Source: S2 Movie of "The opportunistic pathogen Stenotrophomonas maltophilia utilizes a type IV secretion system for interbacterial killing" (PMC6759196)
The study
The authors study a chromosomal type IV secretion system (T4SS) in the opportunistic pathogen S. maltophilia K279a. They mix the bacterium with other species and ask whether and how this system affects their interactions, using plate assays, enzyme-release assays and single-cell microscopy.

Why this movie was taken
It shows the mutant half of a wild-type versus mutant comparison. S. maltophilia ΔvirD4 lacks VirD4, the ATPase coupling protein that directs substrates to the T4SS channel. It is mixed with E. coli expressing red fluorescent protein (RFP). Single panel: phase contrast (grey) overlaid with RFP fluorescence (red). Red cells are E. coli; the non-fluorescent dark rods are S. maltophilia. Cells are pressed between an agar slab and a cover glass at 37°C. One image every 10 min; the printed clock (hours:minutes) runs from 00:00 to 04:10. Scale bar 5 µm.

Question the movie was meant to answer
What happens over time to E. coli cells, and to the S. maltophilia ΔvirD4 cells around them, when the two grow side by side?

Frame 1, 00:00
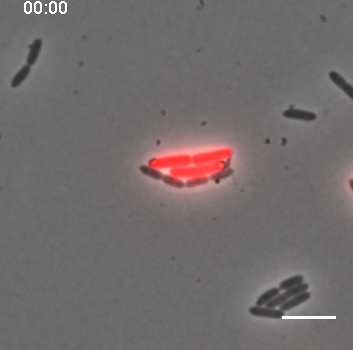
Two Gram-negative species share one thin layer here, pressed flat so that growing neighbours are forced into side-by-side contact. In related Xanthomonadaceae, a T4SS of this kind acts as a contact-dependent weapon: VirD4 recruits toxic effectors at the inner membrane and passes them to the channel, some attack the target's peptidoglycan or membrane lipids, and cognate immunity proteins keep the producers safe from their own toxins (PMC6536674). Without VirD4, S. maltophilia should be unable to load those substrates, even if the rest of the channel assembles. The experiment therefore asks whether contact alone, or any other weapon, harms E. coli. RFP serves as a viability clue: an intact E. coli cell retains it, whereas lysis would release it abruptly.

At the start, three E. coli rods are intact and brightly filled with RFP, two of them end to end, probably sisters from a recent division. Four shorter ΔvirD4 cells form a chain along their flank, so contact already exists, though for how long is unknown. The reddish tint on these neighbours is glow from E. coli, not evidence of protein transfer. Elsewhere, mutant cells sit singly, as a pair and as a cluster of five, useful references for growth away from the competitor. No cell shows clear lysis; growth cannot be judged from one frame.

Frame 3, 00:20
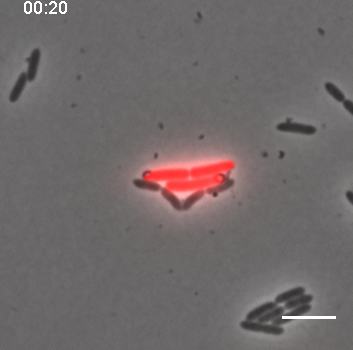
Both species are growing, and 20 minutes of contact has not visibly harmed the three E. coli in view. Each keeps its RFP, so their envelopes are holding, and they have lengthened by roughly 10%. The ΔvirD4 cells elongate faster, by around 20%, both along the E. coli and away from them, so neither contact nor the missing VirD4 obviously slows them.

This growth has buckled the mutant chain. Its cells stay joined pole to pole, and the middle two, probably hemmed in by the outer cells, swing outward into a V. Their flanks lift off the E. coli, so side-by-side contact has shrunk even as the mutants grow. Elsewhere, the cluster goes from five cells to six as a long cell divides, and a rod at the field's edge splits into two.

The RFP glow around a mutant at the other edge vanishes completely between 00:10 and 00:20, while that mutant comes further into view. A loss this abrupt is what lysis of an E. coli just outside the field would give, and a small displacement would probably have left some glow. The source was never seen, so its lysis, its cause or its sudden departure cannot be told apart.

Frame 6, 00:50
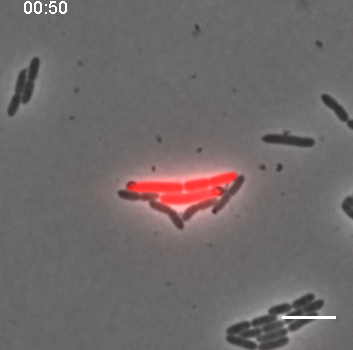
The E. coli are now completing a cell cycle beside the mutant: by 00:50 one of the upper pair has pinched at mid-cell and looks newly split, making four cells. Septation requires coordinated peptidoglycan synthesis and cutting, so its wall machinery evidently works, and every E. coli still holds its RFP. The upper two have lengthened by about 20-30% since 00:20, the lower one less.

The ΔvirD4 cells outpace them, lengthening by roughly 40-60% along the E. coli, with mid-cell constrictions appearing. Away from the competitor, the pair becomes four and the cluster rises from six to about twelve as already long cells divide, though one solitary rod elongates without dividing.

Growth is also breaking up the mutant chain. Its poles slip past one another, and the outer cell pivots until its tip presses against the newly divided E. coli. Contact therefore persists without visible killing, but E. coli's slower growth is hard to interpret without an E. coli growing alone.

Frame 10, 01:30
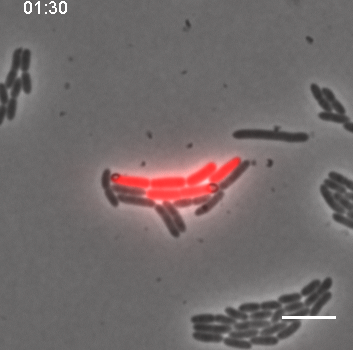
Side-by-side contact between the species has grown since 00:50, yet E. coli completes its divisions instead of lysing. The long upper E. coli splits by 01:20, giving four in that row, and the lower one becomes visibly constricted at mid-cell from about 01:10. The earlier sisters part at their shared pole and slide past each other. Every E. coli keeps its RFP, including one now flanked along its length by a mutant. Small round bodies at two E. coli poles persist without growing, so they are probably not expanding blebs from a weakened wall.

The four chained ΔvirD4 cells have become eight by 01:20 and about ten by 01:30, as two of them split in the last 10 minutes. Their daughters fold side by side: the V closes, and an outer cell swings across an E. coli pole, probably pushed by its elongating sister. Away from E. coli, the group of four also doubles, so contact neither starves nor visibly inhibits the mutant. The solitary rod reaches about 7.5 µm undivided, a division delay unrelated to contact with E. coli. The lower E. coli, the most hemmed in, lengthens least, perhaps from crowding.

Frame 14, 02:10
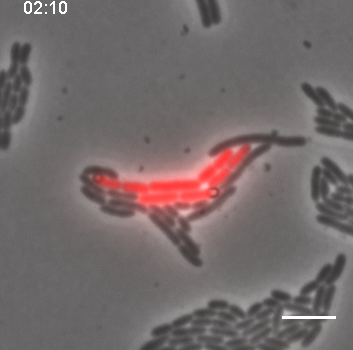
E. coli is now into a second round of division despite contact on several sides. The lower cell has finished splitting, the leftmost upper cell divides by 02:00, and the two slanted sisters each show a septum by 02:10, roughly 80 minutes after they were born. That makes about nine E. coli from the original three. RFP looks weaker in some daughters, but those cells keep their outline and the mutants blur at the same moment, so softer focus is the likeliest reason. Lysis should empty a cell abruptly and leave a pale remnant, and none does.

The ΔvirD4 cells multiply too, wrapping an E. coli pole and stacking along the lower flank. The solitary rod reaches about 9 µm with no clear division and bends over the E. coli tips, so contact now comes from a new side, still without visible killing. Elsewhere, the large mutant cluster roughly doubles, and a mutant pair enters the field, probably pushed in by growth outside it.

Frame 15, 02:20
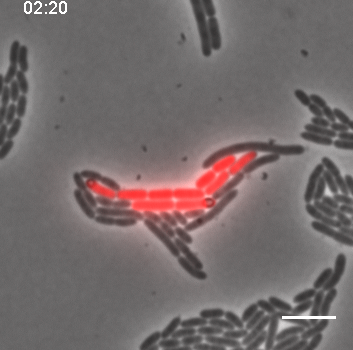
Division in E. coli keeps pace with its crowding. The long upper cell splits between 02:10 and 02:20, and clear gaps now separate the daughters of both slanted sisters, giving ten E. coli from three. Completing several septa while pressed on by mutants argues against effective delivery of wall-degrading effectors. No cell empties: RFP is strong and fairly even in this sharp image, and the round body at one lower E. coli's pole stays about the same size beside a filled cell.

The ΔvirD4 cells also keep dividing in contact: the long rod beneath the slanted E. coli is now two cells, and short daughters abut the lower E. coli at an angle, probably wedged there by growth behind them. The solitary filament remains undivided at nearly 10 µm and curves more closely around the E. coli, so elongation continues while division lags.

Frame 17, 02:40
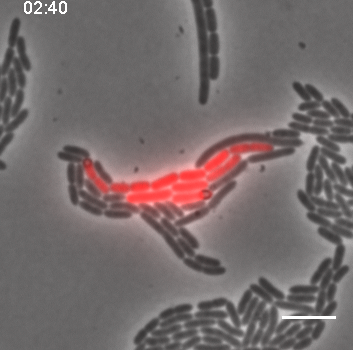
Both species keep growing, and E. coli has now run out of room to extend in a line. One cell of its upper row buckles upward, and a slanted neighbour drops in above the adjacent cell, turning two tiers into three. Growth pressure against the enclosing mutants probably drives this. The E. coli next to the left end cell divides, making eleven, and the end cell itself and the rightmost both appear constricted.

RFP is dimmer in cells at both ends of the E. coli group, but these keep their outlines, one has just divided, and none empties. Outer cells also receive less glow from neighbours, so the dimming is weak evidence of injury.

The ΔvirD4 cells divide too: the rod bowed under the E. coli splits, and the outlying tail gains a cell. The right-hand mutant colony reaches the tip of the solitary filament, and one of its short cells slides over the filament's flank; the filament itself shows no septum. Away from E. coli, another mutant shows nearly 10 µm without a visible septum beside short dividing kin, supporting a division delay independent of contact.

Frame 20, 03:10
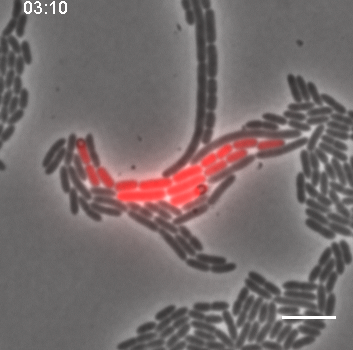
E. coli goes through another burst of division, from eleven cells to about fifteen, and still loses none. The rightmost cell, the lower slanted one and the left end cell all separate by 02:50, and the upper slanted one by 03:10. Cells at both ends are dimmer, but they keep sharp outlines and have just divided, so this does not look like lysis. Growth pressure keeps folding the colony: near the left end, one E. coli slides beside a freshly divided cell while the mutants there fan outward.

A long ΔvirD4 filament, advancing about 3 µm per 10 min and probably pushed by growth outside the field, meets the E. coli by 03:00 and bends along them by 03:10. This adds another contact without visible killing so far.

Mutant growth is now uneven. Several cells beneath the E. coli and in the tail barely lengthen yet stay intact, which could reflect local crowding, nutrient limitation or cell-to-cell variation. The arched filament over the E. coli is still a single cell of more than 10 µm, so its division block persists while short neighbours divide around it.

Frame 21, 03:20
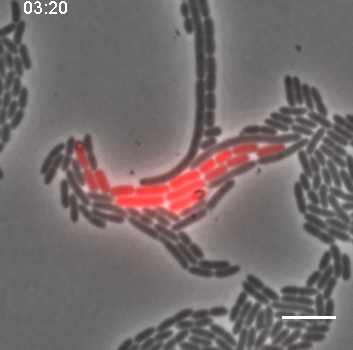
E. coli pauses visibly, with growth falling to a few percent in this interval, but it still shows no sign of being killed. All fifteen or so cells keep RFP and sharp outlines, and none newly separates. The longest, about 4.5 µm, has no clear septum. With sister cells abutting and mutants on most sides, crowding or local nutrient depletion may explain the slowdown. Ten minutes is also too short to rule out a lull between rounds of division.

The mobile element is the ΔvirD4 filament. Its tip slides about 2 µm along the upper E. coli row, turning what was mostly tip contact into flank contact with a second cell. It is probably driven by its own elongation plus pushing from cells behind. The short-celled chain beside it meets the arched filament, cannot advance, and buckles: its two end cells swing sideways. The round body on the lower E. coli stays the same size, again unlike an expanding, weakened envelope.

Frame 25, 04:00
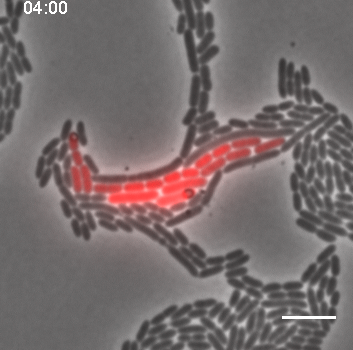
E. coli resumes division after the lull at 03:20, going from about fifteen to eighteen cells without loss. An upper slanted cell splits by 03:30, a cell in the upper row by 03:50, and the left end cell by about 04:00. That row lengthens only about 15% in 40 minutes, so division outpaces elongation and leaves the newest daughters at about 1.5-2 µm. Bacteria often shrink this way as growth slows, probably here from crowding or nutrient limitation. The longest E. coli stays near 4.5 µm, undivided but filled with RFP; stalled growth is not lysis.

The advancing ΔvirD4 filament slides another 3-4 µm, covering the upper row, while septa cut it into several rods. Its division was therefore delayed, not abolished, whereas the arched filament is still one cell of about 11 µm. A mutant beneath the E. coli also swings closer, and the tail runs into the lower mutant colony, where its end cells buckle and stack. Contact is now more extensive, yet no killing is visible in either direction.

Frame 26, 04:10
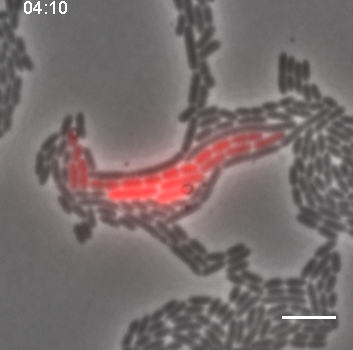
E. coli ends the movie alive beside the mutant: all eighteen or so cells keep their outlines and RFP, and none empties. Growth over these 10 minutes is too small to measure in the softer image, but two cells now look pinched at mid-cell, the leftmost of the row under the filament and one near the opposite end, so division is still under way. Three cells have thus become eighteen in 250 minutes, one doubling in number per 97 minutes, despite flank and pole contact with ΔvirD4 on most sides. Their summed length grew only about 3.5-fold, so the average cell has shrunk from about 4 to 2.5 µm.

The mutants also stay intact. Two or three at the outer edge of the fan beside the E. coli end cell gather into a compact, darker clump. Lysed cells would turn pale, so these have probably tipped or stacked out of the plane.

Contact alone is therefore not lethal here, and no VirD4-independent weapon visibly kills; this strain's genome encodes no type VI system to act as a second contact weapon (PMC10732056). That fits VirD4-dependent killing, which needs the wild-type movie as its other half.

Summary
S. maltophilia ΔvirD4 cannot direct effectors to its T4SS channel, so this movie tests what contact does without that delivery step. Three intact E. coli begin beside a chain of four mutants at 00:00. Both species elongate by 00:20, and the chain buckles and folds as its cells grow, reaching about ten by 01:30. E. coli keep dividing, with about ten cells at 02:20, fifteen at 03:20 and eighteen at 04:10, an average doubling in number near 97 minutes. Their summed length grows only about 3.5-fold, so mean cell length falls from about 4 to 2.5 µm. Continued septation shows that their wall-building machinery works, while retained RFP and sharp outlines show that their envelopes hold. Growth in a confined layer probably drives the later folding and sliding, and from 03:00 a long mutant filament extends contact along the upper E. coli row. After about 03:20, E. coli elongation slows and daughters become shorter, probably through crowding or nutrient limitation. The mutants also multiply, though some delay division.

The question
E. coli survive and proliferate beside ΔvirD4, and the mutants grow and divide around them without visible lysis. The movie answers this clearly for the tracked cells: 00:00 to 01:30 shows division in contact, 02:20 and 03:20 continued increase, and 04:10 about eighteen RFP-filled cells despite extensive contact. The paper's wild-type movie shows what killing looks like: E. coli touching wild-type cells lose all RFP within one 10-minute step, from 00:40 on, and leave pale ghosts. E. coli there that are not yet touched expand about as fast as those here (about 30% in the first 80 minutes in both), so contact with the mutant causes no obvious slowing. The limits are one field with three founders, and an E. coli glow lost abruptly at the field's edge by 00:20, possibly an unseen lysis. Together the two movies support VirD4-dependent killing; a complemented mutant would still be needed to pin it on virD4.

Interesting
Some ΔvirD4 cells elongate while division lags: a solitary rod passes from about 3 µm to nearly 10 µm by 02:20, beginning away from the tracked E. coli, and is still undivided at about 11 µm at 04:10. A second filament does divide after 03:20. The delay is clear, its cause is not. Stress or variable division control is possible; track wild type and mutant alone with FtsZ and DNA-damage reporters.

E. coli in the middle stay brighter than those at the ends by 04:10, and the longest stays near 4.5 µm from 03:20. Stalled growth could reduce RFP dilution there. I am moderately sure of the pattern, but neighbours' glow contributes, and the cause is a guess. A second constitutive reporter, single-cell growth rates and different confinement would test it.

Small round bodies stay at E. coli poles through several divisions, one clearly visible to 04:10. Similar bodies sit on untouched E. coli in the wild-type movie, and one there outlasts the lysis of its cell, so they are not a response to contact and probably not cytoplasm-filled blebs. Attached debris or a separate minicell remain possible. Membrane and DNA dyes, or electron microscopy, would distinguish these.

